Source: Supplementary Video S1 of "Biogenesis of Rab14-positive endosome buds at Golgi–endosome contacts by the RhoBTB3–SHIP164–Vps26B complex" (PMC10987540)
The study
The authors use cultured human cells to study SHIP164, a lipid transfer protein associated with endosomes, and the proteins it binds, including RhoBTB3, an ATPase resident on the Golgi. They ask how these proteins relate to early endosomes and the Golgi.

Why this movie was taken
It is part of the live-cell description of early endosomes and RhoBTB3-positive Golgi vesicles in otherwise untreated HEK293 cells expressing two tagged proteins. YFP-EEA1 (magenta) marks early endosomes; Halo-RhoBTB3 (green) marks Golgi membranes and vesicles. It is a cropped region imaged by confocal microscopy. The left panel shows the magenta channel alone, the right panel the same field with magenta and green merged. Frames are 8 s apart, 30 frames, with a printed clock (min:s) running from 00:00 to 03:52. A scale bar is drawn at lower right; its length is not stated for the movie (the matching figure's insets use 2 µm). Videos 1 and 2 share one caption.

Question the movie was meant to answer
How do early endosomes and RhoBTB3-labelled Golgi vesicles move and where do they lie relative to each other over time?

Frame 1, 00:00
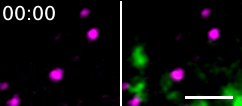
Early endosomes and Golgi-derived membranes share this patch of HEK293 cytoplasm as separate compartments, some of them already lying side by side. EEA1 is recruited to early endosomes by Rab5-GTP and PI3P and tethers them for fusion, so its compact puncta report organelles that receive and sort endocytosed cargo. RhoBTB3 marks irregular, brighter and dimmer membranes. The brightest mass, at the field's edge, is probably part of the main Golgi, and the smaller pieces are probably vesicles or fragments near it.

In other work, both kinds of organelle travel on microtubules by dynein and kinesin, and endosomes exchange cargo with the Golgi. SHIP164, a bridge-like lipid transfer protein, is not labelled here; the movie asks whether the membranes carrying its partner RhoBTB3 stay near endosomes as they move.

At the start, the central EEA1 endosome abuts a faint RhoBTB3 membrane on one flank, with little overlap, as expected for neighbours rather than one mixed compartment. Two endosomes near the brighter RhoBTB3 cluster also border or partly overlap it, whereas the two farthest from it have little or no RhoBTB3 beside them. One frame cannot separate attachment from chance crowding, and confocal resolution cannot prove membrane contact; shared movement would be stronger evidence.

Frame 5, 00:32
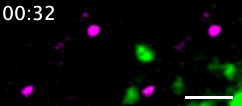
The central early endosome and its RhoBTB3 neighbour remain paired while rearranging, which favours association over chance crowding without proving a tether. The endosome creeps about a quarter of a scale bar in 24 s, while the RhoBTB3 membrane shifts from its flank, through partial overlap, to its other side. This is slow beside typical motor runs, so the pair may be tethered or moving in brief, interrupted steps that 8 s sampling would miss.

EEA1 then fades at 00:24 and is gone at 00:32, though the RhoBTB3 membrane remains. The endosome probably left the focal plane; EEA1 release as Rab5 is lost during maturation is possible but not shown.

The lower endosome makes the larger step: deeply overlapping its RhoBTB3 cluster at 00:16, it moves almost 0.3 of a scale bar by 00:24 and then lies alongside across a narrow, slowly widening gap, as if it were coming loose. Meanwhile the upper RhoBTB3 body becomes rounder and brighter without shrinking and looks briefly ring-like at 00:24, perhaps a curled cisterna or a vesicle's limiting membrane. The bright upper endosome barely moves and has no clear RhoBTB3 partner, so pairing is not universal.

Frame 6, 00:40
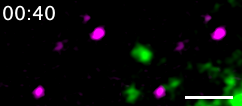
The lower early endosome leaves one RhoBTB3 membrane and meets another, so this association looks exchangeable rather than permanent. In 8 s it moves about a quarter of a scale bar, opening a clear gap from the cluster it had bordered. That cluster hardly moves, so it was not towed along. The RhoBTB3 piece on the other side shifts and extends toward the endosome, and the two now abut with slight overlap at most. A brief microtubule-motor run is the likeliest cause of the endosome's step; whether a tether then captures it, or the two merely met in crowded cytoplasm, needs later frames.

The bright upper endosome and its small, faint neighbour shift a short way in the same direction, still without a clear RhoBTB3 partner. The RhoBTB3 network nearer the main Golgi also rearranges, its link to a bright node fading, through remodelling or a change in focus. The central endosome has not returned beside its former RhoBTB3 neighbour, which no longer looks ring-like.

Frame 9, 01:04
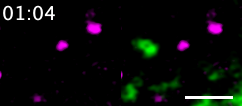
The lower early endosome and its new RhoBTB3 partner stay neighbours for another 24 s, which favours a real but loose association over a passing encounter. The endosome first steps away by about a fifth of a scale bar and then slows. The RhoBTB3 membrane shifts after it, overlaps its edge slightly at 00:56, then stretches into a strip separated by a narrow gap. A flexible tether, or motors pulling the strip along a microtubule, could produce this; neither is shown. The endosome's EEA1 also dims at 01:04, probably through a change in focus.

Meanwhile an isolated endosome brightens almost in place without a RhoBTB3 partner, through refocusing or EEA1 recruitment. The bright upper endosome and its faint neighbour draw closer in the last frame, possibly an early docking, but no fusion is seen. The upper RhoBTB3 body again shows a darker centre between lobes, so its earlier ring-like look fits a curled or folded membrane changing shape or orientation.

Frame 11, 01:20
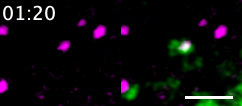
The upper RhoBTB3 membrane travels to the previously isolated early endosome and ends up overlapping it, so here the Golgi-derived membrane does the moving. It covers about 0.7 of a scale bar in 16 s while the endosome stays nearly still. The whole body advances, stretched out, and abuts the endosome at 01:12; by 01:20 its brightest part coincides with the EEA1 signal and a dimmer lobe trails behind. Such directed movement suggests a microtubule motor. The overlap could mean tight apposition or one organelle lying above the other, and does not show fusion.

A second endosome moves in at the field's edge and meets the lower RhoBTB3 cluster, another new pairing. The lower endosome brightens, then nearly disappears while its RhoBTB3 strip remains, more like focus drift than steady EEA1 loss.

The bright upper endosome extends a point at 01:12, then lies apart from a small EEA1 body; this could be fission or a neighbour detaching, and weakens my suggestion of docking.

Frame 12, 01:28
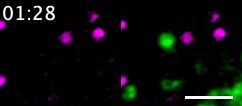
The upper RhoBTB3 membrane separates from the early endosome it overlapped, so that meeting was brief and the two organelles did not merge. Within 8 s the Golgi-derived membrane backs off by about a third of a scale bar, gathering its lobes into one brighter, rounded body. The endosome shifts less, in a different direction, leaving a narrow gap. No clear RhoBTB3 stays on the endosome and no clear EEA1 leaves with the vesicle, which fits apposition or stacking. A reversal soon after an approach suggests opposing microtubule motors, or recoil of a stretched membrane toward its trailing lobe; lipid transfer during the encounter cannot be judged here.

The edge endosome slides along the lower RhoBTB3 cluster but still borders it, while the cluster barely moves and looks hollow, again like a curled membrane. The small EEA1 body swings around the bright endosome without moving farther off, so its earlier separation still cannot be called fission.

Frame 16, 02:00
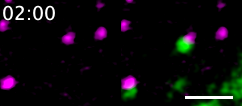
The upper RhoBTB3 membrane returns to the same early endosome and stays beside it, so the separation I called the end of a brief meeting was only a pause. The gap first widens slightly at 01:36. The Golgi-derived membrane then covers about a third of a scale bar in 8 s, abuts the endosome at 01:44 and remains partly overlapping through 02:00, pivoting around its edge. Re-engagement favours a flexible tether or a shared microtubule over one chance encounter, though neither is visible. The EEA1 and RhoBTB3 signals stay largely distinct, so nothing suggests fusion.

The edge endosome repeatedly slides in and out beside the lower RhoBTB3 cluster and overlaps it again at 02:00. The cluster moves much less, so this pairing also looks loose but recurrent. By contrast, the small EEA1 body moves away from the bright endosome, to over half a scale bar, with no visible link, further weakening the docking idea.

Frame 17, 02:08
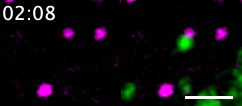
The edge endosome breaks away from the lower RhoBTB3 cluster and runs toward the Golgi side of the field, ending their recurrent pairing for now. It covers almost 0.8 of a scale bar in 8 s, about twice the longest earlier step, while the cluster stays almost in place. A microtubule-motor run is likely, perhaps by dynein if the large RhoBTB3 mass is the main Golgi. Any tether to the cluster must therefore have released or been too weak to drag it. The endosome, matched by its similar size and brightness, now stands just short of another RhoBTB3 fragment with a narrow gap between them, so a second handover is possible but not shown.

By contrast, the upper pair stays joined: the endosome and RhoBTB3 membrane shift the same way, the endosome about a tenth of a scale bar and the membrane half as far, leaving less overlap but continued abutment. Steps this small are compatible with a flexible association but cannot show that one partner pulls the other. The small EEA1 body reaches the field's edge, far from the bright endosome.

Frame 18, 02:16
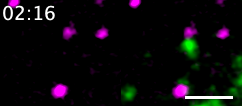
The edge endosome completes the handover that was only possible before: it runs on toward the Golgi side and meets the RhoBTB3 fragment ahead of it. It covers about 0.3 of a scale bar in 8 s, less than half its previous step, so it is slowing as it arrives. The fragment, which had stood apart as an upright patch, now caps the endosome, with a thin extension pointing away and slight overlap along one flank. The membrane may have been pushed aside, remodelled or captured by a tether; later frames must show whether it holds. The abandoned cluster again stays put, supporting exchangeable partners.

The upper RhoBTB3 membrane stretches away from its endosome yet still touches it, as a flexible attachment would allow. That endosome spreads and extends a small EEA1 point while keeping about the same total EEA1, so its coat is redistributed rather than lost; the point is too brief to call a tubule. A faint RhoBTB3 piece now lies between the two pairs, either shed from one of these membranes or newly in focus.

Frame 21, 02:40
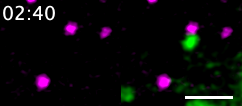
The edge endosome's new RhoBTB3 pairing loosens. It holds for about 16 s while the endosome barely moves, then in the last 8 s the endosome steps away from the Golgi side by just over a third of a scale bar. The RhoBTB3 cap had already thinned into an arc and then faint wisps, so the membrane was remodelled or left the focal plane before departure. A fine strand still touches the endosome's trailing side at 02:40, possibly a stretched attachment or only nearby Golgi network. This reversal suggests a kinesin-driven step after the earlier inward run, though motors are not visible.

The upper pair is steadier. Its RhoBTB3 membrane rounds up, swings to the endosome's flank at 02:24 and returns below it, never losing contact; this repositioning fits a flexible link, while the final step of about 0.05 of a scale bar by each is too small to show towing. That endosome's small EEA1 point is gone at 02:24, but a broader one is drawn out on the side away from its partner at 02:32 and pulled in again by 02:40. No separate piece appears, so these look like passing shape changes rather than fission, and its EEA1 signal ends higher. A bright endosome without RhoBTB3, at the top of the field, also moves by about a quarter of a scale bar between 02:24 and 02:32, so pairing is not required for motility.

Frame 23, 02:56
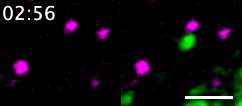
The edge endosome completes its departure from the Golgi-side membranes: it moves another 0.4 of a scale bar outward in 8 s, then slows to little more than 0.1. The RhoBTB3 strand no longer reaches it, and no RhoBTB3 patch leaves with it, so any attachment probably released, although the strand could also have faded from focus. The endosome passes its former RhoBTB3 cluster without rejoining it. A brief outward motor run, perhaps by kinesin, fits this fast-then-slow movement.

The upper pair stays side by side while both partners change shape, but its hold looks looser. The endosome flattens against a broader RhoBTB3 membrane at 02:48, then tilts away at 02:56; the two signals no longer overlap, and only a dim EEA1 foot meets the dim rim of the Golgi-derived membrane. At this resolution that is still abutment, and it fits a flexible attachment without mixing.

Near the main Golgi, a small EEA1 body appears at 02:48 and strengthens almost in place within a RhoBTB3-poor gap. It may have entered focus or be recruiting EEA1; proximity alone does not establish contact.

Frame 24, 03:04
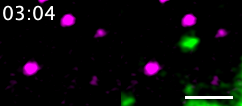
The upper early endosome comes away from its RhoBTB3 partner, opening the first clear gap since they rejoined at 01:44. The endosome does the moving, stepping away by just over a tenth of a scale bar while the Golgi-derived membrane stays almost in place and changes shape. The dim EEA1 foot is gone and the endosome is rounder, whereas a faint RhoBTB3 projection still points across the gap. This could be membrane drawn out as an attachment stretched or let go; a tether too thin to see could still bridge the gap. The earlier separation was reversed, so this may be another pause.

The large endosome that had run outward reverses, moving about a fifth of a scale bar back toward the Golgi side and almost meeting a faint RhoBTB3 piece. Such back-and-forth motion fits opposing motors. The small EEA1 body near the main Golgi barely moves, and the unpaired endosome dims and shrinks, probably leaving focus.

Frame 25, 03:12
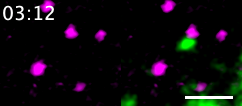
The upper early endosome returns to its RhoBTB3 partner, so the gap at 03:04 was another pause rather than a release. The endosome again does the moving, covering about a quarter of a scale bar in 8 s while the Golgi-derived membrane barely shifts; the two now abut with slight overlap. The RhoBTB3 projection that pointed across the gap is no longer visible, as if a stretched attachment had shortened, although a motor reversal along a shared track would look similar. The endosome also draws out an EEA1 point on its far side, perhaps from tension, but one frame cannot establish a tubule.

Near the main Golgi, the small EEA1 body brightens and, if it is the same one, moves about a third of a scale bar into the RhoBTB3 network, where the signals partly overlap. This may be new apposition or stacking.

The large endosome continues slowly Golgi-ward; the faint RhoBTB3 ahead is gone, and another faint piece now borders its trailing side.

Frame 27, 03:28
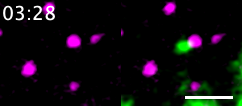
The upper early endosome swings around its RhoBTB3 partner without letting go, which again favours a flexible link over chance crowding. The pair barely changes until 03:20. The endosome then moves about 0.2 of a scale bar in 8 s, from one face of the Golgi-derived membrane to its flank, while that membrane shifts only slightly. Their overlap is now clearer, but the two bodies remain distinct, so closer apposition or partial stacking is likelier than fusion. The EEA1 point becomes a faint separate-looking dot at 03:20, then disappears as the endosome rounds up; retraction, shedding and loss of focus all remain possible.

The large endosome briefly becomes star-shaped almost in place, then reverses outward by nearly 0.2 of a scale bar, leaving no RhoBTB3 beside it, as opposing motors might produce. An unpaired endosome moves toward the upper pair with a tapered tail behind, suggesting membrane under drag. The small EEA1 body stays within the RhoBTB3 network but overlaps it less, so stacking may explain its earlier overlap.

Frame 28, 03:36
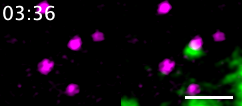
The upper RhoBTB3 membrane now does the moving, swinging about a fifth of a scale bar around its early endosome in 8 s while the endosome shifts only about 0.05. It ends up beneath the endosome, with RhoBTB3 overlapping nearly half of the EEA1 signal. Either partner can therefore pivot around the other without losing contact, as a flexible tether would allow, although a shared track remains possible. The endosome's far side stays free of RhoBTB3 and most of the Golgi-derived membrane lacks EEA1, so closer apposition or stacking is still likelier than mixing.

The large endosome reverses again, running over a third of a scale bar Golgi-ward, probably on microtubule motors. Faint RhoBTB3 now touches its lower edge, too weak to call a new pairing. Its EEA1 looks patchy and lobed, perhaps membrane domains or clustered small endosomes, though noise could contribute.

The unpaired endosome loses its tail and stops approaching the upper pair, so that tail was transient. The small EEA1 body barely moves within the RhoBTB3 network.

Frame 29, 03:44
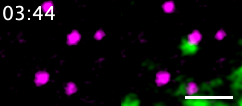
The upper early endosome and its RhoBTB3 membrane now step the same way, though they draw apart as they do so. In 8 s each shifts about a tenth of a scale bar in roughly the same direction, away from the Golgi-rich edge, the endosome slightly farther. A flexible tether could couple them this way, but so could motors on a shared track or local cytoplasmic flow, and steps of this size are ordinary for both partners, so one shared step is weak evidence for attachment. Nearby endosomes move less or in other directions, so whole-field drift is unlikely. Overlap shrinks from nearly half the EEA1 signal to about a fifth, as expected if the deeper overlap was reversible apposition or stacking rather than mixing. The RhoBTB3 membrane turns more lobed and slightly dimmer without covering more area.

The large endosome changes course and moves about a quarter of a scale bar, probably by motors, leaving the faint RhoBTB3 that touched its edge; that contact was passing. Its EEA1 is compact and even again, weakening my suggestion of stable domains or clustered endosomes. The small EEA1 body stays within the RhoBTB3 network.

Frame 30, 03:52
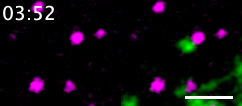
The upper early endosome and its RhoBTB3 membrane stay joined to the end, but their shared travel does not continue. Each shifts by less than a tenth of a scale bar in roughly opposite directions, leaving only a narrow interface as the Golgi-derived membrane draws away, a little smaller and dimmer. Over the sixteen steps since they rejoined, the partners' moves show no consistent common direction, so this is not close towing. They have nevertheless kept a steadier distance than the same two paths give when their timing is shuffled, and have overlapped less, as if they stay near each other but exclude one another; a loose link would do this, still unproven.

The large endosome moves nearly 0.2 of a scale bar toward the RhoBTB3 patch at the lower field edge without reaching it, and becomes star-shaped again, so its outline is labile. The topmost endosome moves a similar distance with no RhoBTB3 beside it, so motility again needs no visible partner. The small EEA1 body stays within the RhoBTB3 network, where a strand now reaches the bright Golgi-side mass, through extension or refocusing.

Overall, these compartments remain distinct while forming selective, reversible associations that vary in duration. Neither lipid transfer nor SHIP164's role is tested here.

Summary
Early endosomes and RhoBTB3-labelled Golgi-derived membranes behave as separate, mobile compartments that repeatedly meet and part. EEA1, recruited by Rab5-GTP and PI3P, reports the endosomes. Known microtubule motors probably drive their stop-and-go runs, although no motors or tracks are labelled here.

Early pairings were loose: the lower endosome left one RhoBTB3 membrane for another by 00:40. At 01:12–01:20 the upper RhoBTB3 membrane travelled to an endosome and overlapped it. They separated at 01:28, rejoined at 01:44 and stayed together to 03:52, apart from a gap at 03:04. Either partner could pivot around the other, and their signals stayed largely distinct after rejoining, which fits apposition better than fusion.

Another endosome left its RhoBTB3 cluster at 02:08, covering almost 0.8 of a scale bar in 8 s, met a fragment nearer the Golgi at 02:16 and left it by 02:40–02:56. Associations therefore ranged from seconds to minutes. Some disappearances probably reflect focus changes, and lipid transfer is not visible.

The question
The movie answers this partly. It shows clearly that both compartments move, and that some endosomes lie beside RhoBTB3 membranes without merging with them. The upper pair is the best evidence: approach and overlap (01:12–01:20), separation and return (01:28–01:44) and side-by-side persistence (02:16, 03:12, 03:52). From 01:44 the partners touched in 16 of 17 frames, but because both stayed in one small area, about 84% would be expected even with their timing shuffled, so persistence alone is weak evidence. Their distance was steadier, and their overlap smaller, than shuffling predicts, which supports coordinated, mutually excluding neighbours. Their individual steps were not correlated, so the shared step at 03:44 does not show towing. In the companion movie of the same study, another pair does travel about 0.8–0.9 of a scale bar the same way in 24 s before parting. The handover at 02:08–02:16 and subsequent departure show that pairing is reversible. Other endosomes have no visible partner, so pairing is selective or depends on location.

Confocal resolution and a single plane cannot prove membrane contact. One cropped field sampled every 8 s cannot give contact frequencies, exclude chance crowding or show that RhoBTB3 or SHIP164 causes pairing. In other work most RhoBTB3 colocalizes with Golgi markers but some with early endosome markers [PMC4931677], so RhoBTB3 alone does not identify every piece as Golgi.

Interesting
First, the upper partners pivot and re-pair (01:44–03:52), possibly through a flexible tether or a shared microtubule. I am moderately confident in the recurrent association, but not in its cause. Faster volumetric imaging with labelled microtubules, acute RhoBTB3 or SHIP164 loss, and correlative electron microscopy could separate these explanations.

Second, the endosomes of the upper area change in opposite ways. The initially bright one without a clear RhoBTB3 partner stays within about 0.3 of a scale bar throughout and loses about half its EEA1 signal by the end, while the paired one roughly triples its signal between 01:44 and 03:52. Recruitment or fusion on one and EEA1 loss on the other are possible, but a slow change in focus could do the same. The restraint of the unpaired endosome may reflect anchoring, perhaps to actin or ER, or inactive motors; that is a guess. Three-dimensional imaging with a second endosome marker, and motor or actin inhibition, would test these ideas.

Third, the upper RhoBTB3 membrane changes from lobed or briefly ring-like (00:24, 01:04) to stretched as it travels (01:12), then to a compact round body once it backs off (01:28), and is stretched again beside its endosome at 02:16. It may fold, or change its tension or orientation. The shape change is fairly clear; a link to pairing is not. Super-resolution volume imaging of paired and unpaired membranes could test that link.

